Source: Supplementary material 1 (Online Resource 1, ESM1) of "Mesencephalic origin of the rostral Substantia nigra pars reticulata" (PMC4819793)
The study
The authors use genetic fate mapping in mouse embryos to ask where GABAergic neurons of the Substantia nigra pars reticulata, a ventral brain nucleus, come from.

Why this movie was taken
To watch labelled cells live in a cultured 250 µm horizontal brain slice from an E13.5 Nkx6.2-tmcre/+; tdTomato-flox/+; Gad67-gfp/+ embryo. Red (tdTomato) permanently marks tamoxifen-induced descendants of Nkx6.2-expressing progenitors; green (GFP) marks GABAergic neurons; yellow is both. The induction day for this slice is not stated. Fluorescence is endogenous. Each frame is a maximum-intensity confocal projection; stacks were taken every 20 min for 16 h, with elapsed time printed at lower right. Playback is stated as 3 frames/s. The white line probably marks the alar–basal boundary, as the dotted line does in the related still images. The inset at upper right magnifies the area of interest; an arrow points to a single neuron. Scale bar 100 µm.

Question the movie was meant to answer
How do the red, green and double-labelled cells behave over 16 h, and does their position relative to the white line change?

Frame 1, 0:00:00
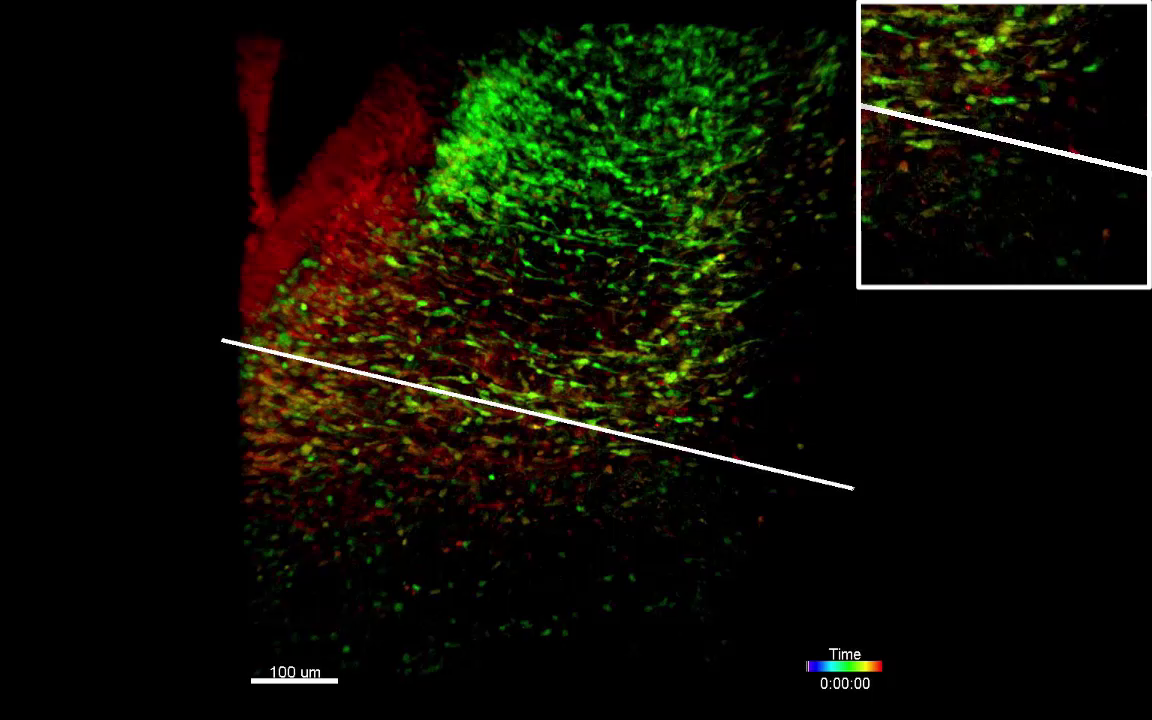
This slice keeps alive a piece of E13.5 ventral brain in which progenitors line the ventricle and their daughters leave the cell cycle, move outward and settle as neurons in the mantle. Tamoxifen-activated Cre switched on tdTomato permanently in Nkx6.2-expressing progenitors, so the label reports ancestry even in cells that no longer express Nkx6.2. Gad67-GFP reports present GABAergic identity, and a cell with both is probably a GABAergic neuron of Nkx6.2 lineage, although a projection can also superimpose cells at different depths.

At the start, the lineage already spans several stages. A compact tdTomato-positive, largely GFP-free wall beside the ventricle is probably the progenitor layer. Double-labelled cells begin just outside it and extend far into the mantle, consistent with GABAergic differentiation after cells leave that layer. A dense GFP-only group nearby has another origin, or its progenitors escaped recombination.

Many mantle cells are spindle-shaped and aligned away from the ventricle, roughly along the white line, as migrating neurons often are; a single frame cannot show that they move. Double-labelled cells already lie on both sides of the line near the ventricle, but the far territory beyond it, magnified in the inset, holds only scattered cells. The experiment asks whether labelled neurons enter it.

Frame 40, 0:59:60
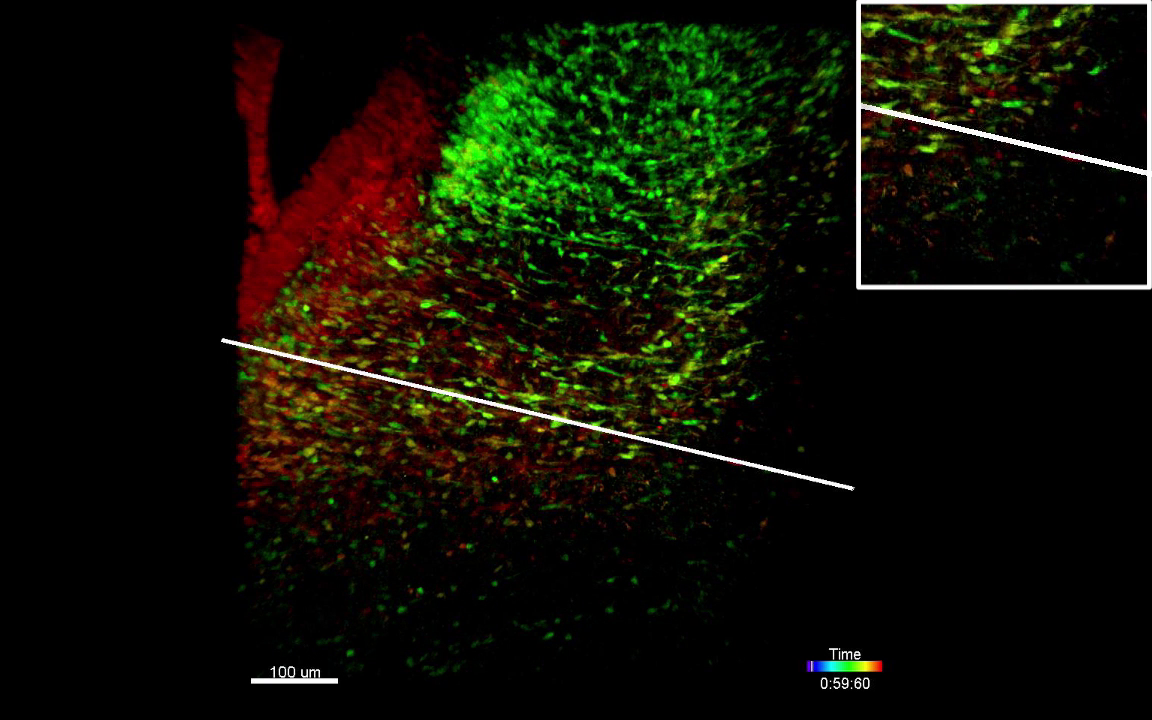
The neurons have begun to rearrange individually, but the population has not yet shifted. Much of the displacement in this first hour is shared: mantle cells, the tdTomato-positive ventricular wall and the GFP-only group all slide together by roughly 4–6 µm, outward and toward the fixed line, as a newly mounted slice settling would. On top of this, spindle-shaped GFP-positive and double-labelled cells change outline slightly, cell by cell, which fits living, motile neurons.

At the outer part of the white line, a tdTomato-positive cell without obvious GFP, first visible at the near edge, shows a sliver just beyond it by 0:59:60. Its visible part shifts about 8 µm while the tissue slides about 3 µm that way, so it may be moving across, although the drawn line hides most of it. The far territory in the inset remains sparse. In culture, embryonic cortical interneurons average roughly 55 µm per hour, with pauses between jumps of the nucleus (PMC7642122), so one hour of small moves establishes neither directed entry nor a change of identity.

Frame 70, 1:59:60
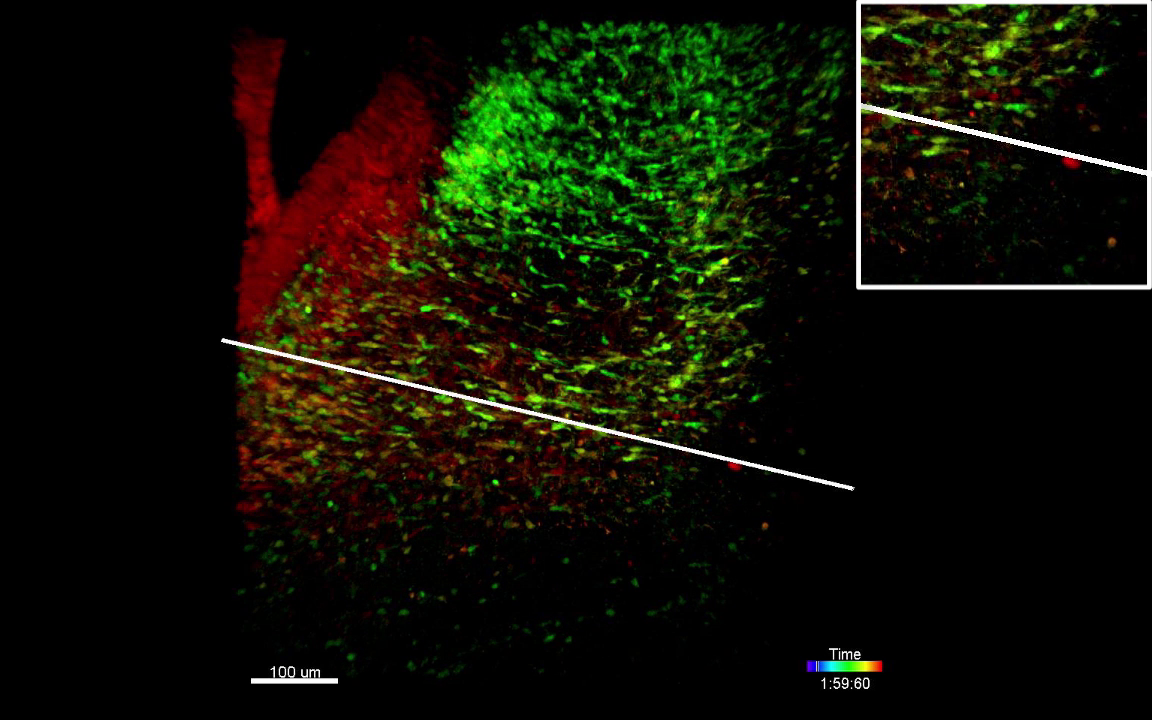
The mantle neurons keep rearranging individually, still without a collective advance across the white line. Some spindle-shaped GFP-positive and double-labelled cells alter their outline or shift by about a cell length or less, while others nearby, including a few small rounded ones, stay put. Such uneven behaviour fits neurons that alternate pauses with short moves.

The clearest event is at the outer part of the line, where the emerging tdTomato-positive cell without obvious GFP comes into the open. It is stretched along the line by 1:19:60, with a thin process pointing toward the ventricle, and by two hours has rounded up brightly just beyond. It descends from an Nkx6.2-expressing progenitor, but may be a non-GABAergic neuron or a cell that has not yet switched on Gad67. It was at the near edge at the start, so it probably crossed; yet the whole step is only about 10 µm, sliding of the slice supplies roughly 4 µm of it, and the drawn line hides part of the path. The double-labelled cells already beyond the line remain close to it, and the territory farther on is still sparse.

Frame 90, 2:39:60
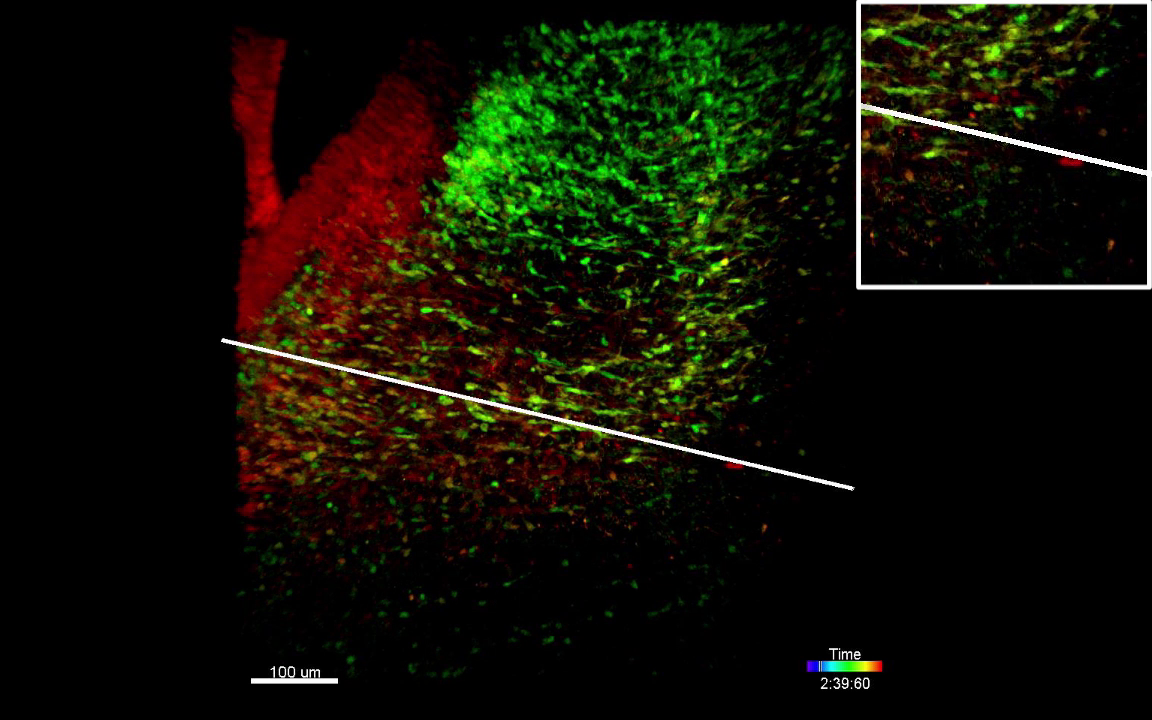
The mantle neurons continue to remodel and make short moves within a stable tissue, and no group has entered the far territory. Over these 40 minutes, some spindle-shaped GFP-positive and double-labelled cells shift or change outline slightly, while the tdTomato-positive ventricular wall, the dense GFP-only group and several rounded cells hold their places. A thin GFP-positive process becomes visible in the mantle near the line, roughly parallel to it. It is probably a leading process or a stretched neuron, but it could also have come into view from another depth.

The tdTomato-positive cell at the outer part of the line does not advance farther. It flattens and elongates along the line, so its earlier emergence now looks less like the start of a steady crossing. It may be pausing, or moving along the boundary. The double-labelled cells beyond the line likewise stay near it, so directed entry is still not shown.

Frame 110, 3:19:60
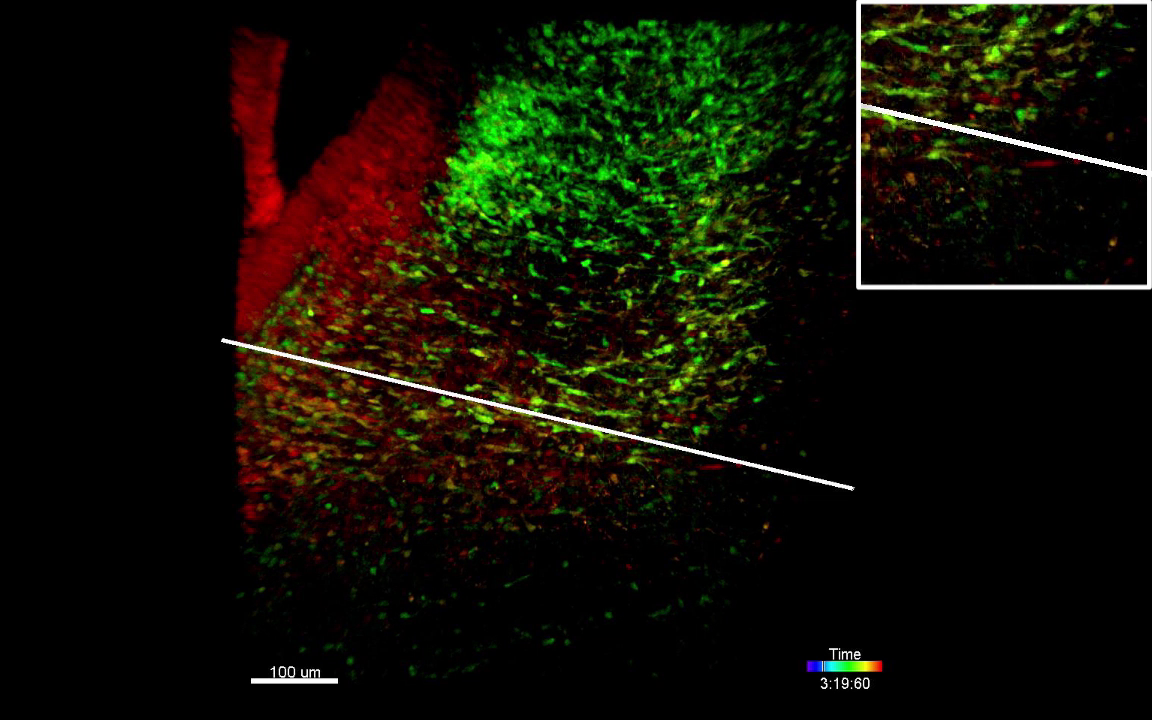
The clearest behaviour now is active movement of the tdTomato-positive, GFP-negative cell just beyond the outer part of the white line. It lengthens into a slender spindle and moves roughly 20–25 µm back toward the ventricular side, mostly in the second 20 minutes. Because the line slants, this path also widens the cell's gap from it slightly. The slow start followed by a faster shift fits a neuron that extends and then pulls its cell body forward; a faint tdTomato-positive streak ahead of it may be the leading process. The earlier suggestion of movement along the boundary therefore needs refining: the cell moves obliquely, gradually entering the territory beyond. Its lineage is clear, but its GABAergic fate is not.

Elsewhere, spindle-shaped GFP-positive and double-labelled neurons make small moves and shape changes. The tdTomato-positive ventricular wall and GFP-only group hold their places, so slice drift does not explain this cell's displacement. No double-labelled group has advanced into the far territory.

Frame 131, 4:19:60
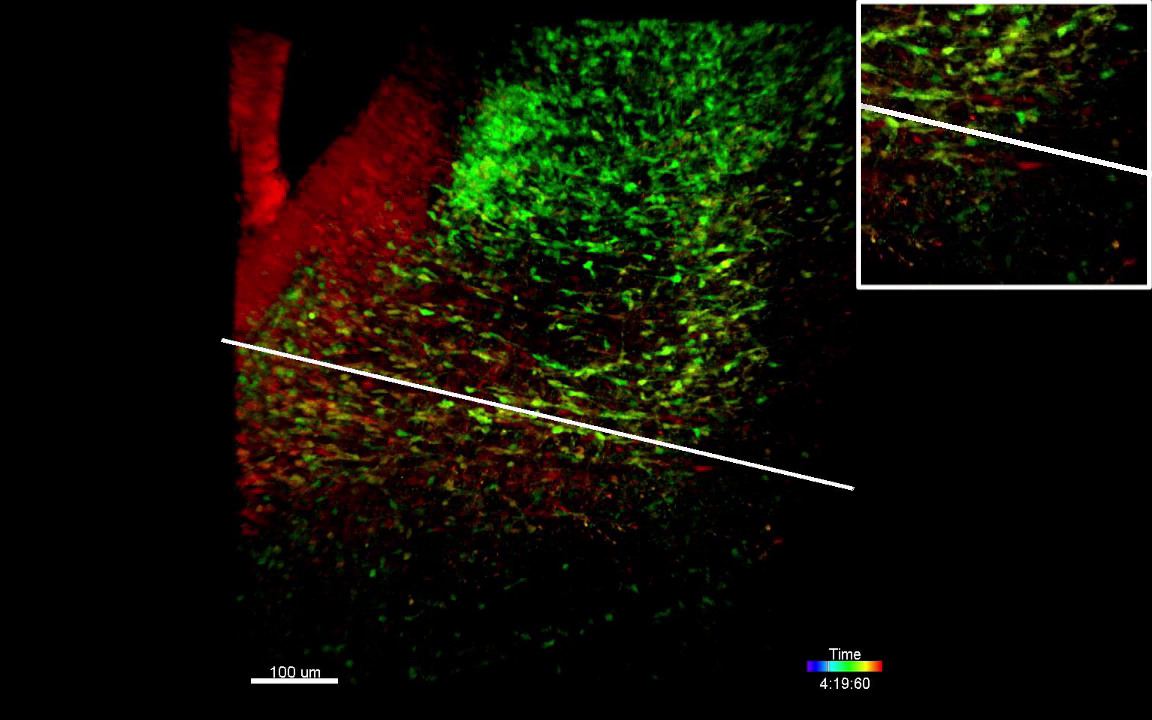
The tdTomato-positive, GFP-negative cell beyond the outer part of the line continues its run and then stops. It travels nearly 20 µm further toward the ventricular side by 3:59:60: at 3:39:60 it is stretched to about 35 µm with its front brightest, and 20 minutes later it is half as long. By 4:19:60 it has slipped back about 5 µm. This probably reflects a cell body catching up with an extended front before a pause, as migrating neurons elsewhere often do. It is now about 17 µm from the line, so it has gone somewhat deeper, but continued entry is not established.

In the mantle, spindle-shaped GFP-positive and double-labelled neurons keep making small, uneven adjustments, and several rounded cells stay put beside the ventricular wall. Beyond the line, fine tdTomato-positive and double-labelled specks and streaks become somewhat clearer, and a small tdTomato-positive body appears at the far edge of the inset. These may be processes or cells coming into view; they have no visible path from the line. A group advance of double-labelled neurons is still absent.

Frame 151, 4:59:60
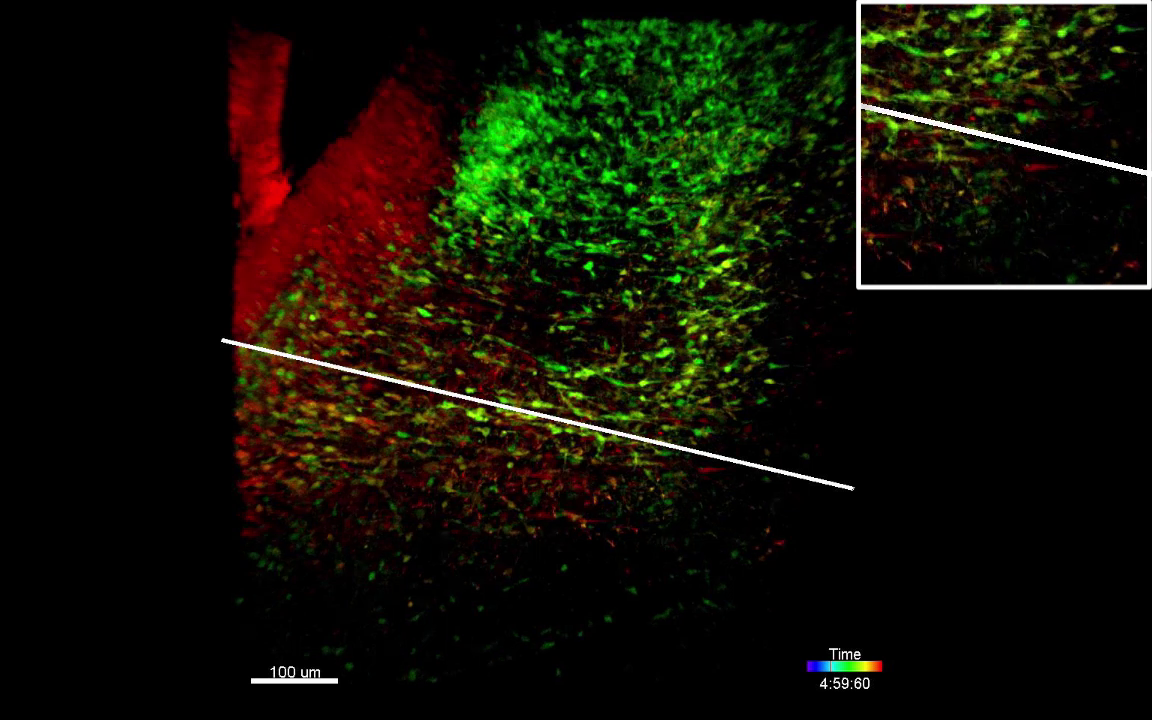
The neurons still rearrange one by one rather than advancing as a group. The tdTomato-positive, GFP-negative cell beyond the outer part of the white line reverses its run. It shifts about 7 µm back outward, nearly all in the first 20 minutes, then holds position with a slender, tapered body. The surrounding tissue slides only about 1 µm, so most of this is the cell's own movement. A small reversal fits exploratory, saltatory migration better than steady entry into the territory beyond.

Just beyond the line, thin tdTomato-positive streaks and small double-labelled profiles become more distinct, some nearly parallel to the line. They are probably processes of Nkx6.2-lineage cells exploring the region, although shifts in depth could also expose them. Their cell bodies cannot be traced back across the line. Spindle-shaped mantle neurons make small adjustments, some rounded cells stay put, and the far territory remains sparse.

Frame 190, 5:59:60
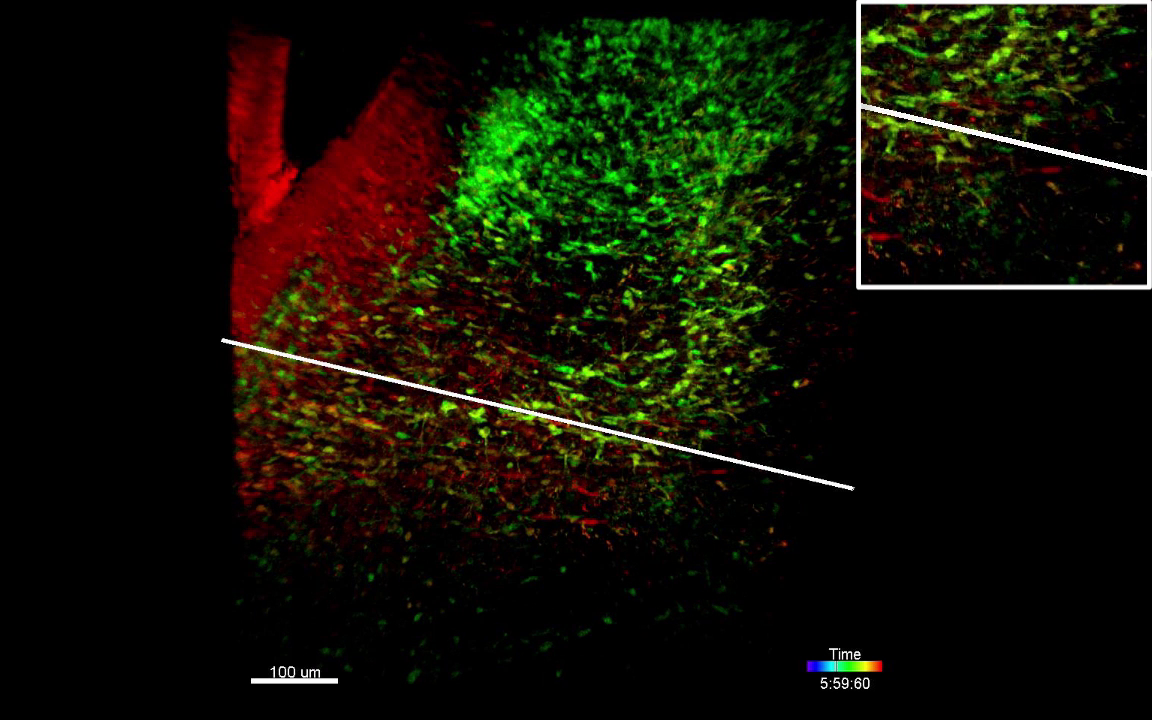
The double-labelled neurons just beyond the white line are mainly changing shape, not advancing. Along its middle stretch, several become more compact and angular, with short protrusions, over the hour. In the inset, double-labelled profiles that had lain mostly along the line now also point away from it into the far territory, as neurons sampling a new direction would.

A double-labelled neuron also becomes visible about 30 µm beyond the outer part of the line. Faint oblique streaks there at 5:19:60 and 5:39:60 condense into a compact body by 5:59:60. It may have pulled its cell body along a process or risen from another depth, since it has no visible path from the line. Farther in, roughly 70–100 µm from the line, a few tdTomato-positive, GFP-negative profiles strengthen, with the same uncertainty.

The tdTomato-positive cell followed earlier reverses again. It moves about 12 µm further outward in the first 20 minutes, while the tissue slides less than 1 µm, then holds with a slightly shorter body. The cell is thus moving back and forth along the line rather than entering. A group advance is still absent.

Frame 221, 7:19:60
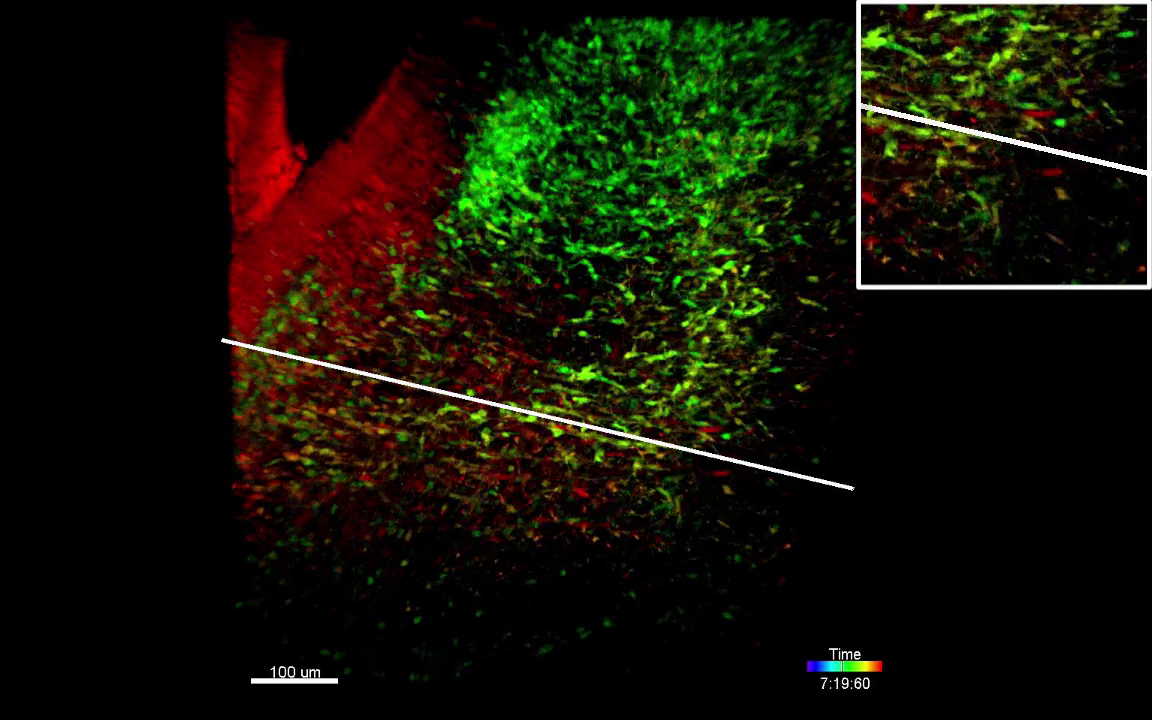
A double-labelled neuron beyond the white line begins moving deeper into the far territory. Its compact body becomes distinct about 55 µm past the line at 6:39:60, beside a forked GFP-positive profile. It holds there for 20 minutes while a thin process grows straight away from the line, and by 7:19:60 the cell is stretched along that process. In cortical interneurons, too, the leading process advances and swells before the cell body follows (PMC7642122). How this neuron reached its starting point is not visible.

Nearer the line, the double-labelled neuron that condensed about 30 µm past it becomes triangular and stays. On the near side, a thin process containing GFP points toward the line by 7:19:60, perhaps from a neuron about to approach.

Other cells behave independently. The angular double-labelled neurons along the middle of the line rework their outlines with little progress, and the tdTomato-positive cell followed earlier stays put as a bright spindle. A second such cell becomes distinct on the near side. One of the deeper tdTomato-positive profiles strengthens and then fades, so appearance alone there is weak evidence of arrival.

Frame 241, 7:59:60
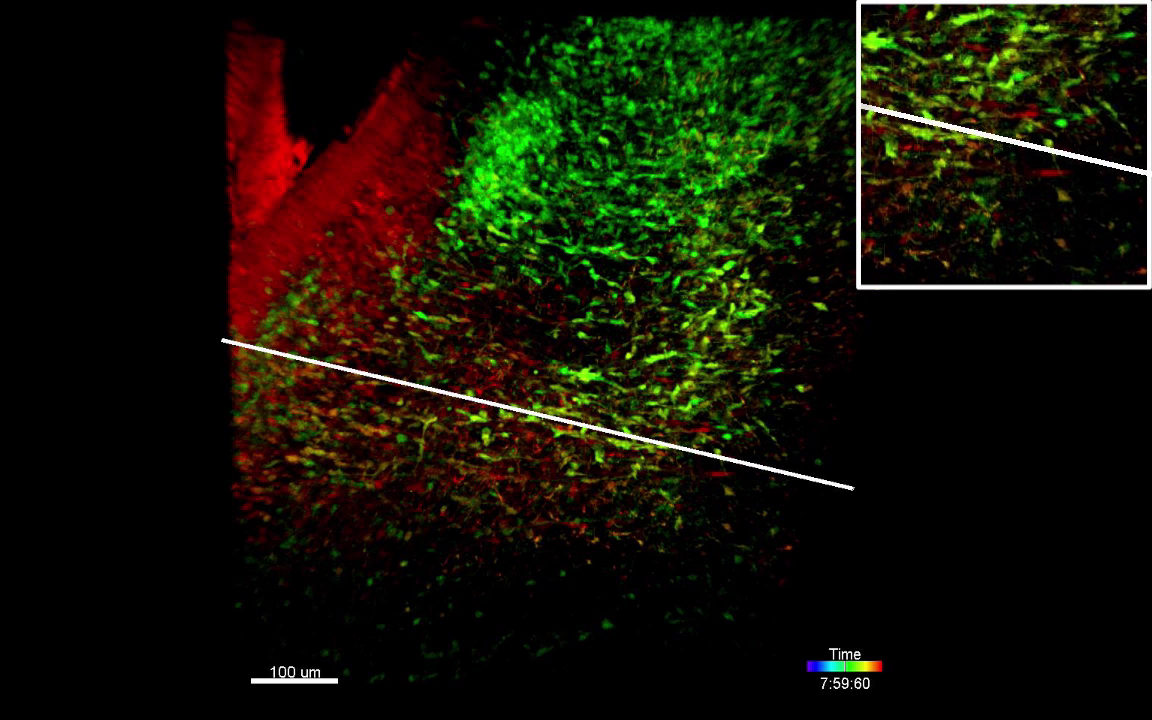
Two double-labelled neurons now show directed behaviour beyond the white line. The one already deep in the territory pulls its body along the process it had extended: by 7:39:60 it is compact again about 80 µm past the line, some 25 µm deeper than before it stretched, and it then nearly pauses. Tissue sliding is below 1 µm, so this is migration, probably by nucleokinesis.

At the outer part of the line, a pear-shaped double-labelled neuron abuts the near edge at 7:39:60. By 7:59:60 its rounded body sits there while a thin process reaches almost 20 µm beyond. A GABAergic neuron of Nkx6.2 lineage sampling the far side would look like this.

Nearer the ventricle, another double-labelled profile beyond the line becomes clearly branched, with a long arm running obliquely away. Migrating interneurons elsewhere steer by branching the leading process, although overlapping cells could mimic a fork. Some tdTomato-positive bodies farther out fade, perhaps because sampled depth shifted. The tdTomato-positive cell at the outer part of the line becomes thinner but stays put.

